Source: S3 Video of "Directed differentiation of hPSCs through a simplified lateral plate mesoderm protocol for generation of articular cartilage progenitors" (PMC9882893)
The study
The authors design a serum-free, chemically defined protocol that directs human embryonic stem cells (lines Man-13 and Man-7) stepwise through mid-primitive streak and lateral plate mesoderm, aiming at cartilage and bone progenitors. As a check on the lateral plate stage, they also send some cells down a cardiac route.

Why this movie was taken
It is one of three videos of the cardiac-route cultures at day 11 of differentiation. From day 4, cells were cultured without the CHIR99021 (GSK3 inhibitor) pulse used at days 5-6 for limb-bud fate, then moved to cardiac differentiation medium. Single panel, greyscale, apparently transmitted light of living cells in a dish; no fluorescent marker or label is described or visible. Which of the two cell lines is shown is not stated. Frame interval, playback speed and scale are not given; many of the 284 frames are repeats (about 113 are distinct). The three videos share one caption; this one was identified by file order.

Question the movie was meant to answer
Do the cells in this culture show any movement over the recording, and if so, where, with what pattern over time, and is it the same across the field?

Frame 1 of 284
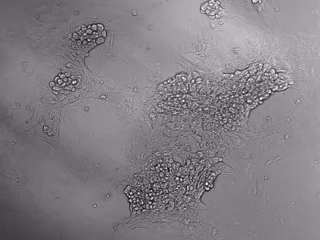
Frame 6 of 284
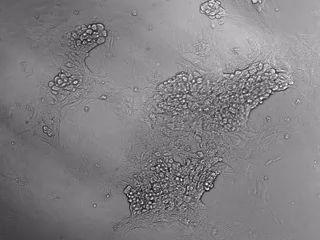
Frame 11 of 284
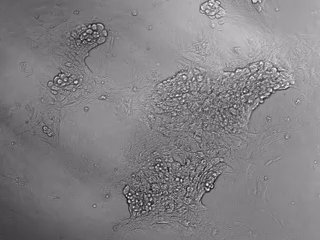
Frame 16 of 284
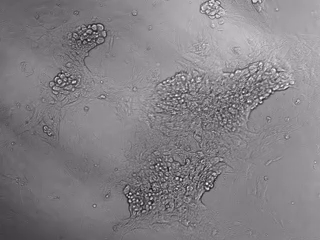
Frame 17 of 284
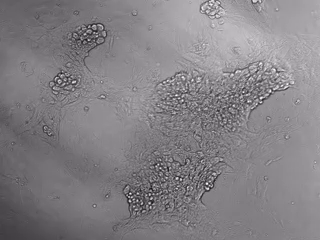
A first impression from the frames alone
The small colony keeps a steady, large phase lead over the large aggregates. The colony opens while the aggregates are still compact (frame 6) and is closed while they are still about half spread (frame 16). The notes follow this order to the end, at about two frames on closing and three to four on spreading in a beat of about 18. A lead of a tenth to a fifth of a cycle is much longer than conduction through a well-coupled cardiomyocyte sheet would be expected to take over this distance. Inference: the colony may be the pacemaker acting through a very slow, poorly coupled strip. Alternatively, two independent beaters may be locked together through stretch of shared cells or matrix. Because the motion is periodic, the aggregates could also be leading, with the colony following late in the cycle.

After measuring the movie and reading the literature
Small heart-cell colonies beat before large ones
In every beat that could be checked the small colony contracted and relaxed before the large cell masses, and the contraction delay grows with distance as a slow wave would, although some extra delay at the thin strip between them is not excluded.

What cannot be tested comes first: the film shows motion only, so neither electrical conduction nor mechanical entrainment can be demonstrated, and without scale or playback speed no absolute speed can be given.

The observation holds. In one movie of about 15 beats, the small left colony was ahead of the aggregate bodies in 10 of 10 informative contractions and 16 of 16 informative relaxations. The camera took only about 3.5 images per beat, so the lag is shorter than one image. Folding the images onto one cycle gives a lead of 0.115 cycle on contraction and 0.18-0.19 on relaxation, about 2 and 3.5 file frames, as the first reader noted. Inserted lags were recovered accurately, colony and right aggregate share image rows, and phase taken from the aggregates alone predicts the colonies throughout.

The cause is less certain. The first reader proposed a very slow, poorly coupled strip or two beaters locked by stretch. Contraction timing instead grows with distance, including inside the continuous upper aggregate, and distance explains it better than a two-block step (R2 0.92 against 0.81 in 25 separate tiles). Measured directly, crossing the strip costs 0.061 cycle per 100 pixels, against 0.069 in the aggregate and 0.098 between the left colonies. A slow wave over the whole field is the best account, at about 60%.

Several results go against its simplest form. Adding a block offset improves the fit and leaves 0.041 cycle [0.026,0.064] beyond distance. Relaxation is closer to a step, 0.138 across the strip against 0.034 within the aggregate, perhaps because the colony stays contracted for less of the cycle. The strip itself is passively stretched. The upper-left cluster seems to contract before the small colony, but at a loose threshold in only 7 of 11 beats. A conduction delay and phase-locked oscillators cannot be separated, since the period changes too little.

Of the other two movies, S2 repeats a lead between clusters of about 0.1 cycle on one rhythm. S1, a continuous sheet, shares one rhythm with offsets that do not follow distance.

The paper says day-11 clusters 'began beating asynchronously' and cites these films, with no timing in the passages read; Figs 1 and 5 and S1 Data add none. The main clusters here are out of step yet locked. Slow spread from a local source in young human cardiomyocytes is known (PMC5339708), as are delays between clusters (PMC7210299). What remains new is a small, indirect measurement in one field.

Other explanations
1. Colony as pacemaker through a specially slow strip: about 15%. For: the contraction offset of 0.041 beyond distance and the relaxation step. Against: direct crossing delay per distance no larger than in tissue.
2. Independent beaters locked by stretch: about 12%. For: strip stretched in antiphase and brief lengthening of the aggregate before it shortens. Against: delay continues through continuous aggregate.
3. Electrically coupled oscillators with a fixed phase pattern: about 10%. The lag is 0.42 images at period 3.41 and 0.41 at 3.64; intervals overlap, so constant time and constant phase cannot be told apart.
4. Aggregates lead with the colony late in the cycle, or aliased reversed time: about 3%. It needs a rate about 2.5 times higher and shortening slower than lengthening.
5. Uncoupled clusters: excluded for the main regions over these 15 beats only. The weak top-edge cluster (R2 0.51) cannot be judged.
6. Readout, repeated-frame or compression artefact: excluded by same-row regions and injected lags.

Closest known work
Nearest: PMC5339708 (passages read): hESC-cardiomyocyte monolayers with local pacemaking regions and conduction of about 35 mm/s at day 18, up to 120 mm/s at day 28. Same: spread from one region in young cells. Differs: electrical, calibrated, monolayer. Left as new: only the motion-based order and size of lag, between partly separated day-11 clusters on this lateral-plate route.
PMC7210299 (passages read): clusters of hiPSC-cardiomyocytes can delay a wave passing between them; this matches rival 1.
PMC3123623 (passages read): fibroblasts join beating networks with slower propagation and occasional loss of synchrony; delays of milliseconds.
PMC7511828 (passages read): spontaneous contraction and relaxation need not follow electrical order; relaxation has its own pattern, as here.
PMC4585316 (passages read): mouse stem-cell cardiomyocyte strands conduct at 5.5 cm/s against 34.9 cm/s in primary cells.
PMC8178324 (passages read): joined beating clusters synchronise.

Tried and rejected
Displacement components per region misordered parts of the aggregates because tissue is pulled by neighbours; local area strain replaced them. Constant-rate folding fitted poorly. The distance correlation of r = 0.95 used 193 overlapping tiles; 25 non-overlapping tiles gave R2 0.92 but also a block offset, so the claim that the strip adds nothing was withdrawn. The first S2 phase fit (R2 0.72) was redone. The impression of no lag in S1 from the colour map was wrong. Constant-time against constant-phase was inconclusive. One dropped image change was corrected in a check.

